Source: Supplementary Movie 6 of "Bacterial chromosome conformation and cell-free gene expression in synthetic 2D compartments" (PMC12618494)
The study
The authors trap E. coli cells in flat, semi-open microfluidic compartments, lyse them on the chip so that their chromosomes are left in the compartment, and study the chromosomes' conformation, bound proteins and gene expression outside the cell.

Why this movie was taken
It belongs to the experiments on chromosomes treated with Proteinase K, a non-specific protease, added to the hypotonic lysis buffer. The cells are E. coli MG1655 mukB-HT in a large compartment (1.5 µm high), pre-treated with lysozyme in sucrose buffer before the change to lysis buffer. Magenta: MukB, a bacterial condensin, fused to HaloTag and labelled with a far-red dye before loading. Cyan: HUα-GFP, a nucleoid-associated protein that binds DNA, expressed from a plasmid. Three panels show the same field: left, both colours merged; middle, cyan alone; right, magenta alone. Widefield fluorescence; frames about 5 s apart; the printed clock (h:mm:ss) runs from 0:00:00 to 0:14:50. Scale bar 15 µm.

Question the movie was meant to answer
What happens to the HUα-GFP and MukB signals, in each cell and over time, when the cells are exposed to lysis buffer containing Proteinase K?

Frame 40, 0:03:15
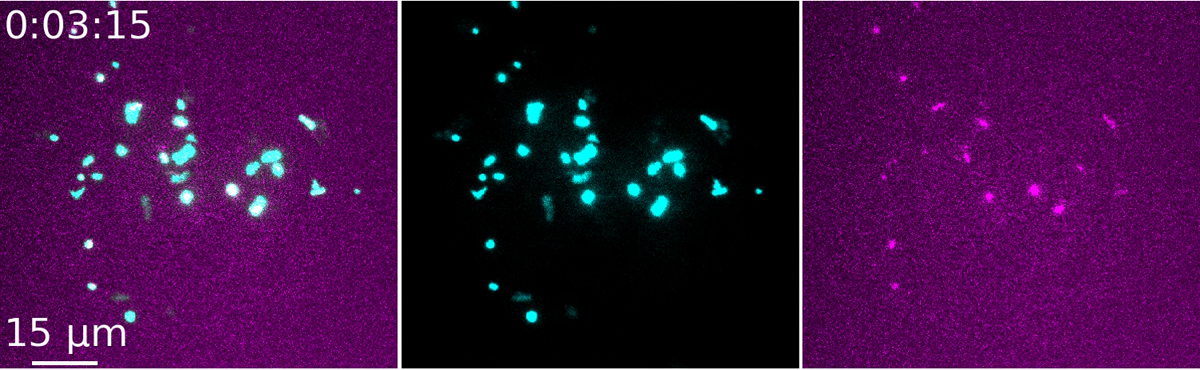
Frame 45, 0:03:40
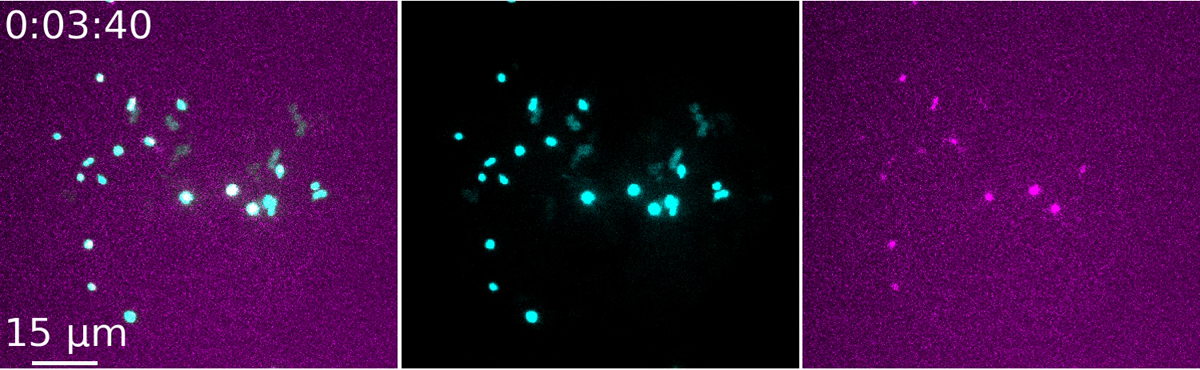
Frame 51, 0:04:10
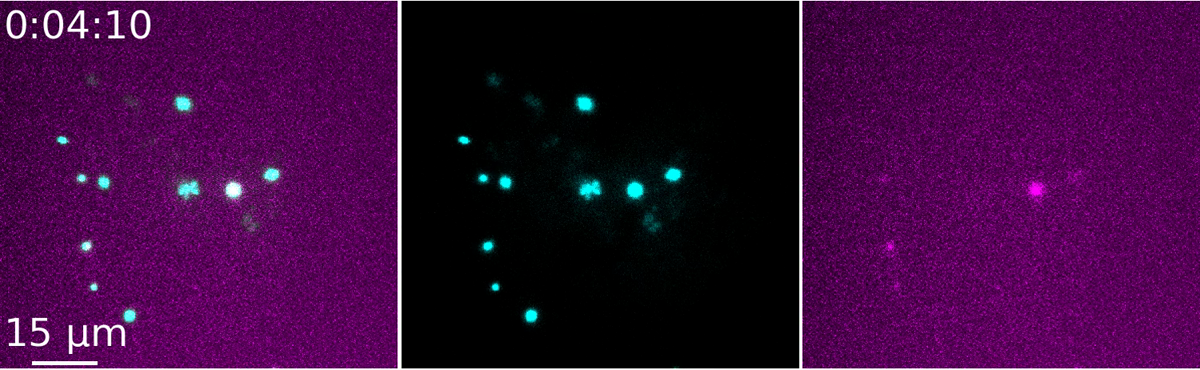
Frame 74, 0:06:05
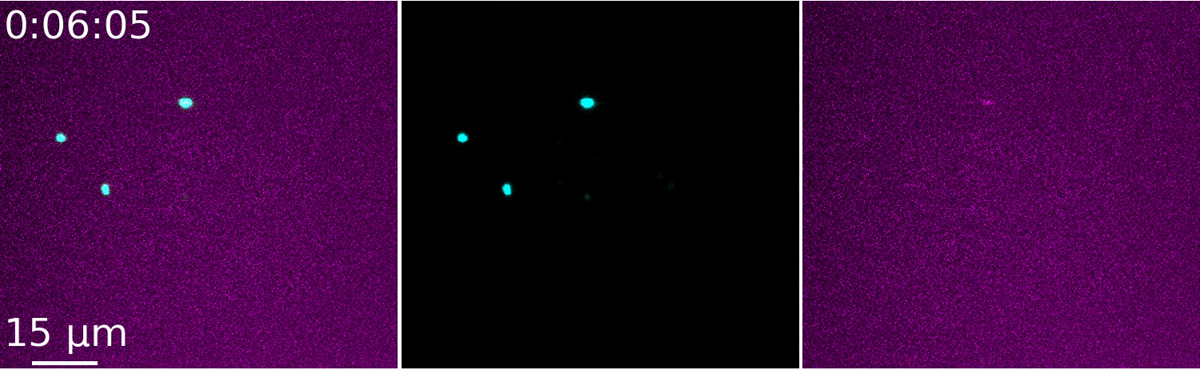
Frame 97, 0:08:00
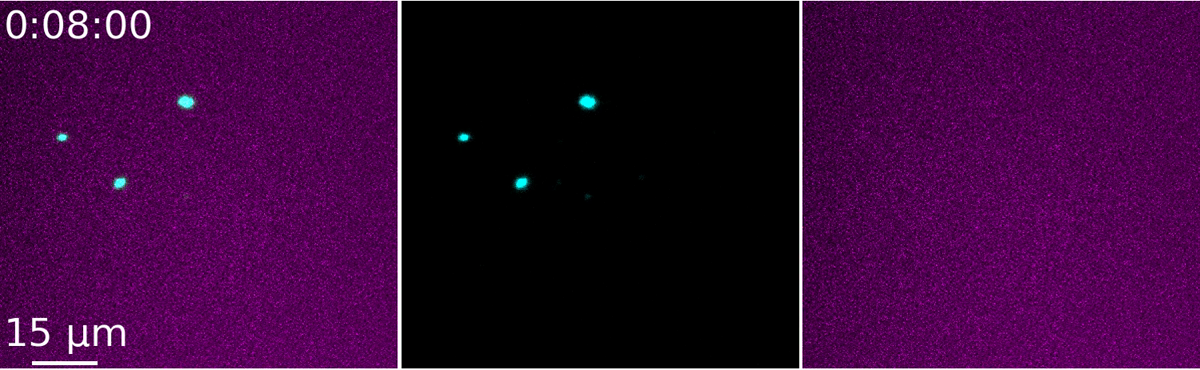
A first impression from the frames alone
One cell loses MukB, then HU, without forming an expanded lobed cloud. Seen: this cell's MukB fades from about 0:05:15 and is absent at 0:05:40; HU stays bright, then shrinks to a dim point by about 0:05:55 and is nearly gone by 0:06:05. At 0:05:30 it looks wider than the other three bodies, so real swelling may add to the defocus then. Inference: a small breach may let protease in, or GFP out, while the wall still holds the nucleoid. A fast burst between frames or tilt out of focus is possible.

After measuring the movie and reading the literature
One cell lost its DNA proteins without bursting
Of 19 dying bacteria measured in this movie, one lost its condensin signal and then, 10 to 15 seconds later, lost its DNA-binding HU signal in place over about 25 seconds while shrinking instead of spreading into a cloud; what let the proteins go, and where its DNA went, is untested.

Tests that would settle the cause come first: a DNA stain, an envelope dye and a two-colour movie without protease. None can be had from these files, so the cause is untested.

What is seen is solid for one cell. Most lysozyme-treated E. coli in this movie lose MukB as HU spreads into a cloud that then fades. Of 18 comparison cells, 15 expand by measurement, 2 only by eye, and 1 disappears within one frame. Cell R is the single clear exception of 19. Its MukB was strong until frame 64 and gone by frames 67-69, while a surviving neighbour kept its own. Its HU, fitted to allow for saturation and taken relative to that neighbour, held at about 1.2-1.3 until frame 69, with one defocused outlier of 1.67, then fell to 0.01 by frame 74. Its radius shrank throughout the fall, where isolated comparison cells roughly doubled theirs. The swelling suggested at 0:05:30 is focus.

The order MukB then HU is not special to R. In all 17 comparison cells with MukB it went in the same frame as HU dispersal or earlier, and four kept a compact HU body for one or two frames afterwards. The paper's own Supplementary Fig. 11 shows MukB already absent when HU is a cloud, and its Supplementary Fig. 2 shows MukB mostly lost on lysis without protease while HU persists.

I infer incomplete lysis: a leaky envelope that let MukB out and protease in but kept the nucleoid from spreading, at about 55%. Several measurements do not help it. R was elongated, which could mean leftover wall, but two other elongated cells gave clouds. R lost HU more slowly at first than open clouds did. About a third of HU should be free, yet no such early drop was seen. MukB is larger than HU-GFP, so a small hole is not shown. One other cell, (131,103), barely widened by radius and remains unresolved. An HU-free nucleoid leaving unseen cannot be excluded.

The nearest paper opened, PMC11873781, already reports osmotically lysed B. subtilis spheroplasts whose DNA barely expanded; PMC6338858 reports E. coli that leak GFP but keep HU. What is left is one E. coli cell with two proteins timed under protease. The source legend speaks of three intact cells and does not describe R. No other movie opened can test it. The use is modest: lysis traces pooled across cells may mix bursting with leaking.

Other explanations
Ordinary fast burst (15%): clouds elsewhere persist several frames and R was followed through five frames of falling HU with a shrinking radius; but (158,158) vanished in one frame, and ejection of an HU-free nucleoid would be invisible.
Protease cutting MukB faster than HU inside a leaky cell (20% as the cause of the order): not separable from MukB escape; in all 17 comparison cells with MukB, its signal was gone in the same frame as, or before, HU dispersal.
Saturation or focus shortening or lengthening the lag (10%): the fit allows for clipping, but a 20% early HU loss would be missed.
Drift or tilt out of focus (3%): defocus widens, R narrowed and T, M, L stayed.
Bleaching (2%): T kept MukB.
Satellite spot as ejected contents: a faint spot lies by R before the loss by eye; measured without contamination by R only from frame 72, it stays 10-18 counts to frame 79 while R empties, so unlikely.

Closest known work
Nearest: PMC11873781 (opened, passages): on-chip osmotic lysis of B. subtilis spheroplasts left some cells lysed with DNA only minimally expanded and others unlysed. Same: lysis without expansion, mixed outcomes. Left as new: one E. coli example under protease with two proteins timed, and no DNA stain to match theirs.
PMC6338858 (opened, passages): E. coli permeabilised by LL-37 loses free GFP in seconds and keeps HU. Same: free protein first, HU kept, no burst. Differs: agent, no protease, and a size limit that MukB would not pass.
PMC10865782 (opened, passages): phage lysis leaves rod-shaped ghosts. Differs in cause; no nucleoid-protein order.
PMC12618494: source paper.

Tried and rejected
Swelling before HU loss: not supported.
MukB-first as special to R: rejected. Of 17 comparison cells with MukB, 4 ((131,103), (251,214), (87,247), (94,286)) kept a compact bright HU body for 1-2 frames after MukB loss, 1 more ((184,151)) is ambiguous through merging; the other 12 lost MukB in the frame where HU dispersed or had begun to spread. R's lag is the longest seen, by about one frame.
Elongation as the sign of a protected cell: rejected by (303,126) and (93,157).
HU loss as fast as on open clouds: withdrawn.
(131,103) as a second in-place case: HU lags MukB by two frames and the radius barely rises (6.3 to 7.0), but the montage shows a widened, irregular cloud and a neighbour is close; unresolved, and it weakens uniqueness.
In-place loss in Movie 5: ambiguous.

